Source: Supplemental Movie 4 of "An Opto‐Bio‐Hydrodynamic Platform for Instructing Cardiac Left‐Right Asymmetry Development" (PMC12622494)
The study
The authors use a programmable 1064-nm near-infrared laser on live zebrafish embryos embedded in agarose, aiming at the left-right organizer (Kupffer's vesicle), a fluid-filled vesicle lined with rotating cilia. They ask how light affects the cilia, the fluid flow and the later position of the heart.

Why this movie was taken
It belongs to the 'indirect' experiments, in which the beam is focused on a cell the authors call a hair cell and not on the cilium itself. One cilium (black arrow, labelled 'Cilium') that rotates anticlockwise before the laser is filmed. Single grey-scale panel, apparently transmitted light with a 60x water-immersion objective; no fluorescent marker is described. Printed text gives the laser state ('Laser off', 'Laser on'), the authors' reading of the rotation direction, and 'Speed: X1' (real-time playback). Black side bars are padding. No scale bar or clock is visible in the frames supplied; the strain, exact stage, laser power and frame rate of this clip are not stated.

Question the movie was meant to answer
Does the rotation of an anticlockwise cilium depend on whether the laser is on, and if so, in what way?

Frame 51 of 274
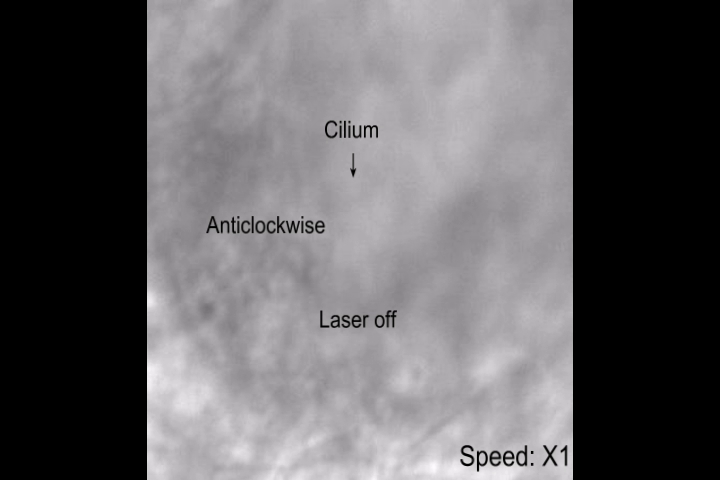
Kupffer's vesicle is a fluid-filled sac lined by epithelial cells, most of which carry one motile cilium. The authors' "hair cell" is presumably one of these monociliated cells rather than a sensory hair cell. From other work, dynein motors powered by ATP slide the axoneme's microtubule doublets against each other, whirling the cilium at about 33-40 turns per second (PMC5608511), normally clockwise when viewed from tip to base (PMC5544429). Dynein arrangement sets the handedness, and the tilt of many cilia turns their rotation into a directional flow. That flow represses *dand5* on the left, allowing Nodal signalling there to bias heart position.

The experiment targets the cell body, so any response would have to reach the axoneme indirectly, perhaps through heat, calcium or altered ATP supply, or through force on the cell.

The system is at its unperturbed baseline, with the laser off and the cilium labelled anticlockwise. That could mean a view from the base, an unusual cilium, or a camera too slow for the beat, which can make a cilium seem to turn backwards. Unstained tissue gives only refractive contrast: the granular area is probably cytoplasm of the lining cells, and the smoother area beneath the arrow lumen. There the cilium is at most a very faint dark arc, and one still cannot show its rotation.

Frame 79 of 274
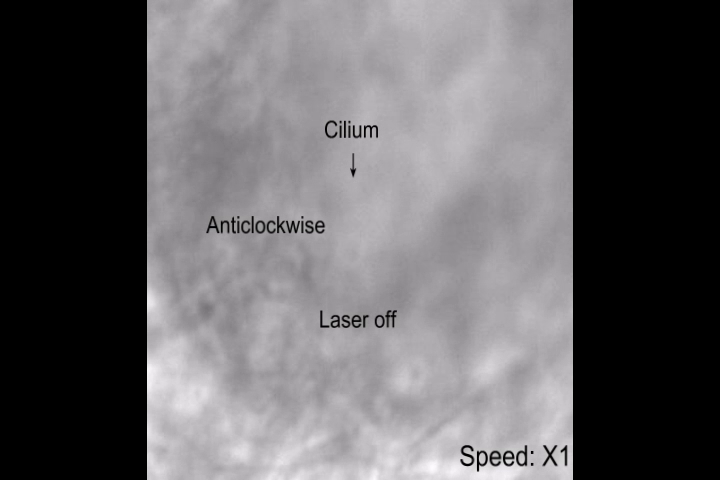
The cilium is beating steadily with the laser off, and it appears to turn anticlockwise, as labelled. It completes a little over two turns in this interval, each taking about 11-14 frames. In every turn it shows first as a small dark spot, where part of the shaft probably points along the line of sight, and then as a thin curved line that sweeps round until the spot returns. That alternation fits a tilted cilium whirling around a cone.

If playback is 25-30 frames per second, the apparent rate is about two turns per second, more than ten times below the 33-40 per second measured in this vesicle (PMC5608511). Either this cilium is unusually slow, or the camera catches a fast beat about once or a few times per frame and shows only the leftover drift in phase. In the second case neither the speed nor the direction on screen need be the real one.

The lining cells hold almost still, neither contracting nor swelling, so this is a usable baseline for both cell and cilium.

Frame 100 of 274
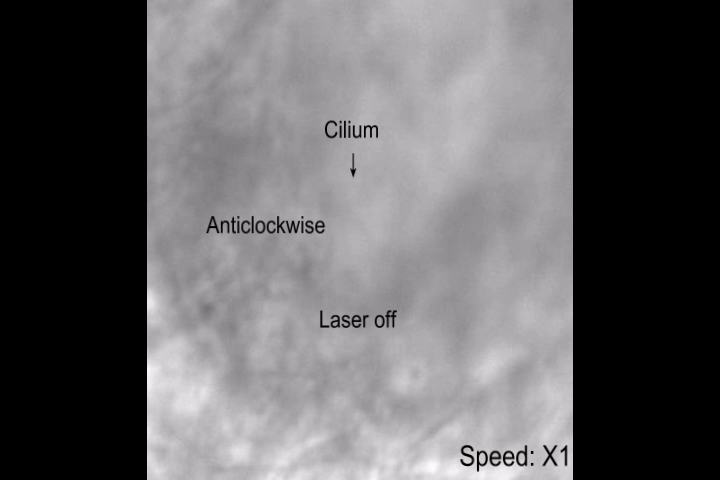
The cilium keeps turning anticlockwise through the end of the baseline, adding about one and a half turns at roughly 13-14 frames each. That is somewhat slower than at the start of the recording, so its apparent rate already wanders with the laser off, and only a clearly larger change should later be credited to light.

The lining cells are not visibly rocked by the beat: the dark granule, the pale patches and the edge of the smooth lumen stay in place apart from a very slight creep in the granular cytoplasm next to the lumen. A steady cell body fits a basal body held firmly in the apical actin cortex, as known from other motile ciliated cells, although the movie does not show this anchorage. The same sequence of shapes returns on each turn, so the waveform is regular even if its true rate is uncertain.

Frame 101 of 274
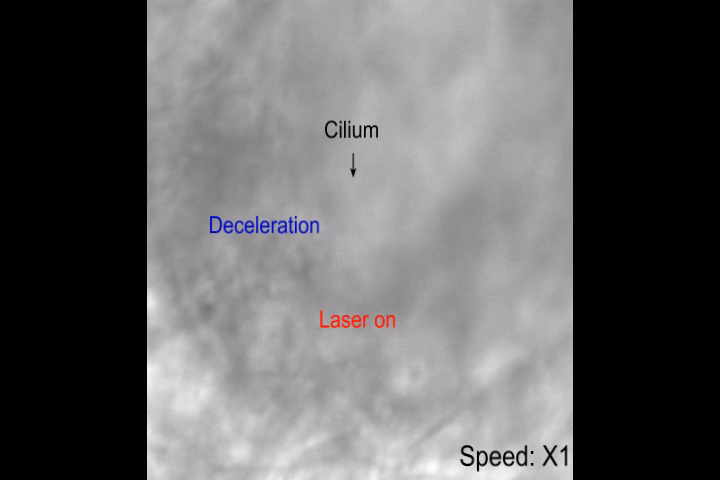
The experiment now passes from baseline to stimulus: the near-infrared laser comes on, and the authors mark the anticlockwise cilium as decelerating. The lining cells show no immediate response. The dark granule, the pale cytoplasmic patches and the lumen edge all match the frame before, so there is no abrupt displacement, swelling or blebbing.

The cilium, a faint curved line darkening toward its spot stage, simply continues its turn. One frame is too short to show a change of pace, so "deceleration" is the authors' reading of the coming phase.

If apparent rotation slows, it has two readings. Taken literally, dyneins drive the axoneme less, which mild warming would not readily explain, since warming speeds other cilia (mouse airway, PMC4199259); calcium, force on the basal body or heat stress would remain possible. If the beat is undersampled, however, apparent anticlockwise slowing could equally be a clockwise beat speeding up toward the frame rate, just what warming would predict.

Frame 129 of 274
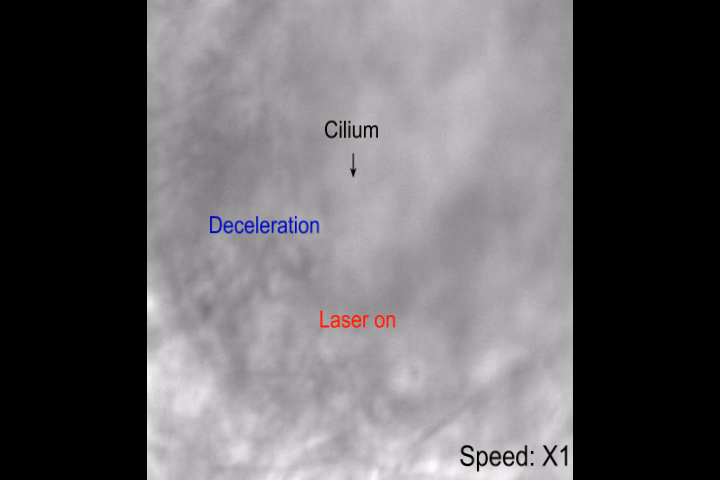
The cilium's apparent anticlockwise turning slows as soon as the laser comes on. Its dark-spot stage, which took about six to seven frames in the last baseline turns, now stretches to about 14, and the whole interval holds only one turn where the same time at baseline held about two. The change is visible within roughly half a second (assuming 25-30 frames per second), and the direction is still anticlockwise.

So fast an onset argues against gradual ATP depletion. Focal heating is fast enough: over cell-sized distances heat spreads within milliseconds, so local warming has probably levelled off, although surrounding tissue could still warm slowly. A calcium rise or a small force on the basal body could also act this fast. Whether the real beat slowed or sped up depends on how it was sampled.

The lining cells show no pull, swelling or blebbing, so gross heat damage or a large displacement of the cells in view is unlikely.

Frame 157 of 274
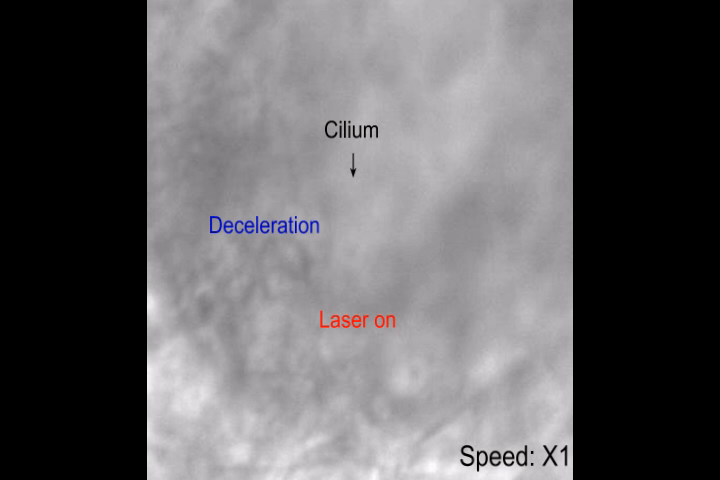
The cilium settles at a slower apparent pace instead of slowing further. It makes about one and a third anticlockwise turns in this interval, at roughly 21 frames each, against 13-14 late in the baseline. After the sharp dip at laser onset the rate has partly recovered and become steady.

At this scale viscosity overwhelms inertia, so a cilium cannot coast, and its speed follows dynein torque, drag and beat shape from moment to moment. A step to a new steady rate therefore suggests a quickly established condition, such as local warming that has levelled off or a held calcium level, rather than ATP draining away. The shapes shown in each turn look the same as before the laser, so the beat keeps its form while its apparent rate changes.

The lining cells do not swell, contract or bleb, though the dark granule is becoming slightly fainter. The beam's focus is not marked, so these stable cells may not include the targeted one.

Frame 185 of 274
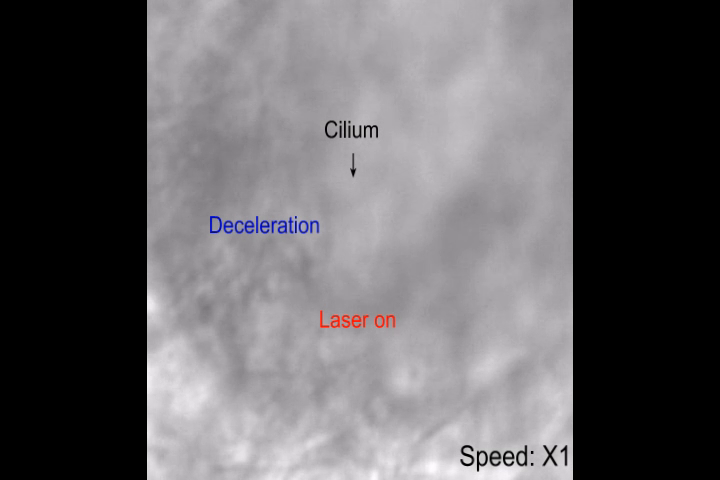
The cilium holds its reduced apparent rate, making a little over one more anticlockwise turn at about 21-23 frames each. The authors still write deceleration, but what the cilium shows is a plateau at roughly 60% of its baseline pace, now about three seconds into the exposure (assuming 25-30 frames per second). It has neither stopped nor lost its regular waveform, so its dyneins are still well coordinated.

Known axonemes have a fixed handedness, so a loss of drive should slow or stop rotation without reversing it; a true reversal would need dynein activity to travel around the axoneme the other way. Recovery after the laser goes off would argue against lasting damage, so that is an informative test.

The lining cells remain in place, but the dark granule has slowly lost contrast and the granular cytoplasm beside the lumen has crept by a very small distance. A slight focus drift or ordinary cell movement could do this.

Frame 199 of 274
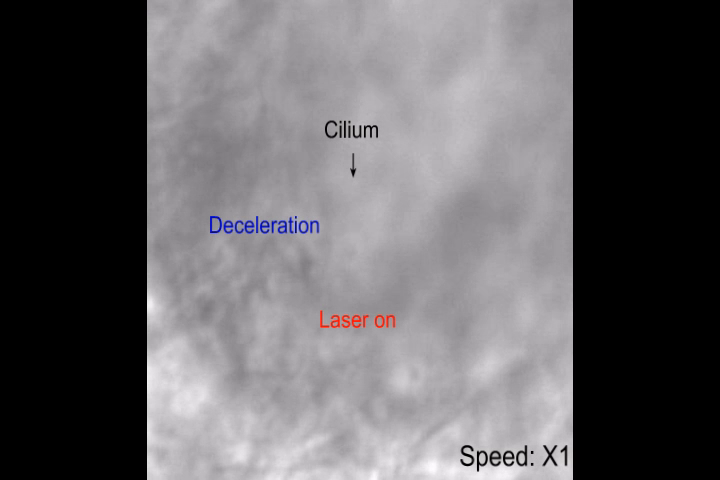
The cilium is still turning anticlockwise, completing most of another turn and ending at its dark-spot stage. It is not fading to a stop: it sweeps from the line stage to the spot at least as quickly as in the preceding turns. The authors' deceleration label has thus covered a sharp initial dip followed by a steady slower pace, not a continuous decline.

If this slower rate is real, the flow the cilium drives would have fallen at once and roughly in proportion, because viscous flow has almost no memory. If the beat is undersampled, the real rate may instead have risen a little. Kupffer's vesicle normally has dozens of motile cilia, so one altered for seconds would probably change flow only locally and is unlikely by itself to shift left-right signalling.

The lining cells show no visible deformation over this half second or so.

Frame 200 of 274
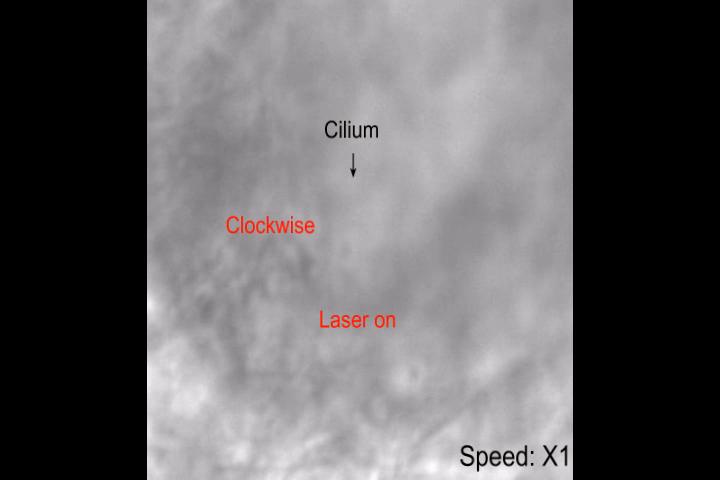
The cilium now passes, by the authors' label, from slowing to clockwise rotation while the laser is still on. It is caught at its dark-spot stage and hardly moves between the two frames, so this single step shows neither direction. No jump in the lining cells accompanies it: the granule, pale patches and ring-like body stay in place, so the cell has not rolled or twisted enough to flip our view.

If the cilium does reverse, falling ATP or heat damage alone would not suffice, since dyneins must still deliver torque, with their activity travelling around the axoneme in the opposite order. Calcium is a candidate, since it reorients ciliary strokes in *Paramecium*, but that is not the same as reversed rotation here.

Slowing followed by apparent reversal is also what undersampling gives when a clockwise beat rises past the frame rate or a multiple of it, or an anticlockwise beat falls past it. A modest change in real rate could then explain both labels, so the capture rate is decisive.

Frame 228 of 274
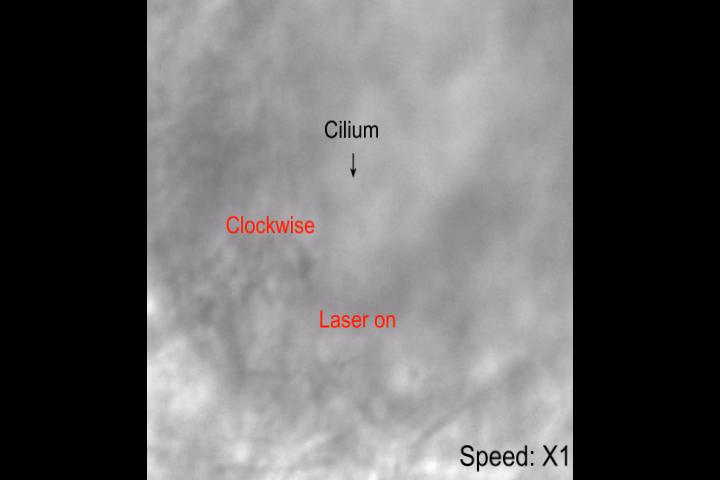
The cilium visibly reverses its apparent rotation: from the dark spot it backs through the short segment and the curved line, then returns to the spot the other way round. It completes about one and a half clockwise turns, the first in about 20 frames and the next in about 12, so it gains speed in the new direction. The authors' label therefore matches what the screen shows.

The shapes argue that the real beat may not have reversed. They are nearly the same as before, with the curved stage bending the same way, and simply appear in reverse order. In viscous fluid a whirling cilium is bent by drag, so true reversal should normally alter or flip that bend. Undersampling of an unchanged waveform, with its rate crossing the frame rate or a multiple of it, would replay the same shapes backwards.

If the reversal is real, dyneins are still using ATP and the local flow should reverse too; no tracer can be followed here to test it. The lining cells show only slow, slight creep.

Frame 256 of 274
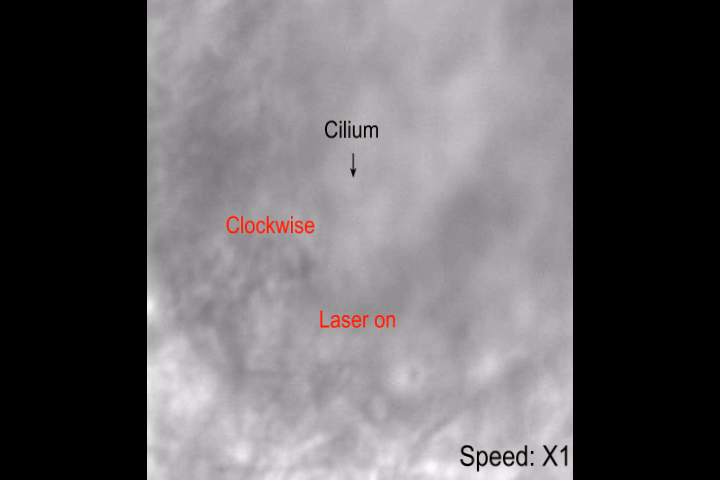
The cilium now turns clockwise at a steady, faster apparent pace, completing nearly three turns at about 10 frames each. At 25-30 frames per second that is about 2.5-3 turns per second, quicker than its anticlockwise baseline, so this is no faltering beat. The dyneins keep a regular, coordinated waveform, and the familiar order of spot, segment, curved line and spot repeats.

Counting clockwise as positive, the apparent rate has moved in one sense since the laser came on: from clearly negative, to less negative, to positive. One process that keeps raising the frequency of a clockwise beat, such as warming, would give this order if the camera undersamples it; an anticlockwise beat that keeps falling would too. Taken literally, the same record would require the axoneme to slow, reverse and then speed up.

The lining cells show no swelling or abrupt strain. Whether the effect needs the beam moment by moment or has been switched more lastingly cannot be judged while the laser stays on.

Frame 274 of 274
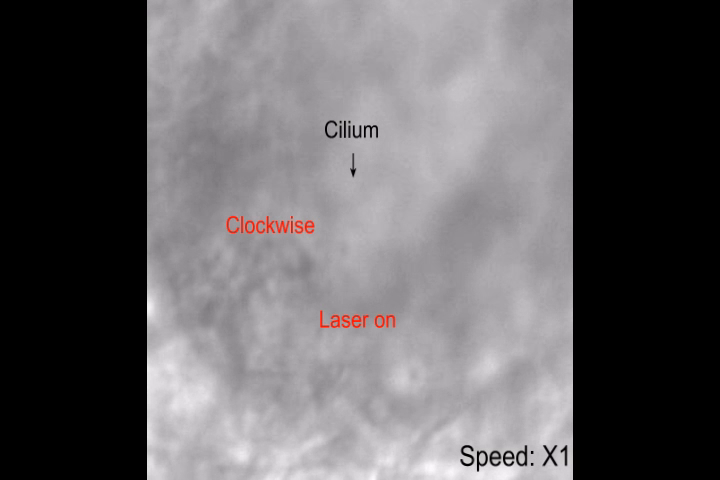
The cilium ends the recording still turning clockwise at about 10-11 frames per turn, with the laser on. Its apparent rate has levelled off, so whatever changed at the reversal has reached a new steady state. The cells in view have withstood about six to seven seconds of exposure (assuming 25-30 frames per second) without gross deformation, although the dark granule is now clearly fainter than at the start and the granular cytoplasm has crept slightly; subtler damage or a calcium rise would not show.

The movie stops before the laser goes off, so the recovery test never comes. Laser onset is followed by apparent slowing and later by apparent reversal in one cilium, but whether its dyneins need the beam continuously remains open: the cause may persist with the light, or a trigger may have tipped the axoneme into a beat that sustains itself.

Because the clockwise turns retrace the anticlockwise shapes, a rate change seen through undersampling explains the record at least as well as true reversal. Faster capture, tracer particles and a laser-off phase would test it.

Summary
Cilia in Kupffer's vesicle turn as ATP-powered dyneins slide axonemal microtubules against each other. From other work, their combined tilted rotation drives the flow that biases left-right signalling and heart position. Here the beam targets a cell, so any effect must reach the cilium indirectly.

The first 50 frames are a title card. The cilium is faint but visible below the arrow, alternating between a dark spot and a curved line. With the laser off (frames 51-100; 1.7-2 s at an assumed 25-30 frames per second) it appears to turn anticlockwise every 11-14 frames. At laser onset its apparent turning slows at once, then holds steady at about 21 frames per turn (101-199; 3.3-4 s). Around frame 200 it reverses, and it soon turns clockwise every 10-11 frames until the end (200-274; 2.5-3 s). The cells neither blebbed nor swelled; they crept only slightly.

These rates, about 1-3 turns per second, are far below the 33-40 per second measured in this organ (PMC5608511), so the beat is probably undersampled. A true reversal would require dynein activity to travel around the axoneme in the opposite order.

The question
Yes, on screen: the apparent rotation changes with the laser. It slows within about half a second of onset, stays anticlockwise at about 60% of its baseline rate, then reverses with the beam still on. The labels match this, except that "deceleration" is a step to a plateau rather than a continuous slowing.

The movie does not establish that the real beat slowed or reversed. One cilium without a sham exposure cannot exclude coincidence, its apparent rate drifted a little before the laser, and the recording ends before recovery could be seen.

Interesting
1. The clockwise turns replay the anticlockwise shapes in reverse order, with the same bend. Drag should normally change the bend in a true reversal, so this favours an unchanged waveform sampled too slowly. If the cilium really beats clockwise near the assumed frame rate, a rise of about 20%, from about 23-28 to 28-33 turns per second, would give the slowing and the reversal. A falling anticlockwise beat is also possible. Confidence is moderate. Test with capture at several hundred frames per second and tracer particles.

2. Two companion movies fit the rising-rate reading. A cilium appearing clockwise turns about twice as fast with the laser on (Movie 3), and another rises from about 0.19 to 0.48 turns per frame between 0 and 120 mW (Movie 5). In all three cilia the laser shifts apparent rotation in the clockwise sense. Warming is a plausible cause, since it speeds mouse airway cilia (PMC4199259), but temperature was not shown. Confidence is moderate for the trend, low for the mechanism. Test with local thermometry and a calcium reporter.

3. The response comes in two steps: an immediate one at laser onset and another 3.3-4 s later. The second could reflect slow tissue warming, a calcium change or an unmarked change in laser power. Confidence is high in the timing, low in the cause. Test with recorded power and beam position.

4. The dark granule loses about a third of its contrast, mostly during exposure, while nearby cytoplasm creeps slightly. Slow movement had begun before the laser, so focus drift or ordinary cell movement is as plausible as a light effect. Confidence is low. Test with fast z-stacks and sham exposure.

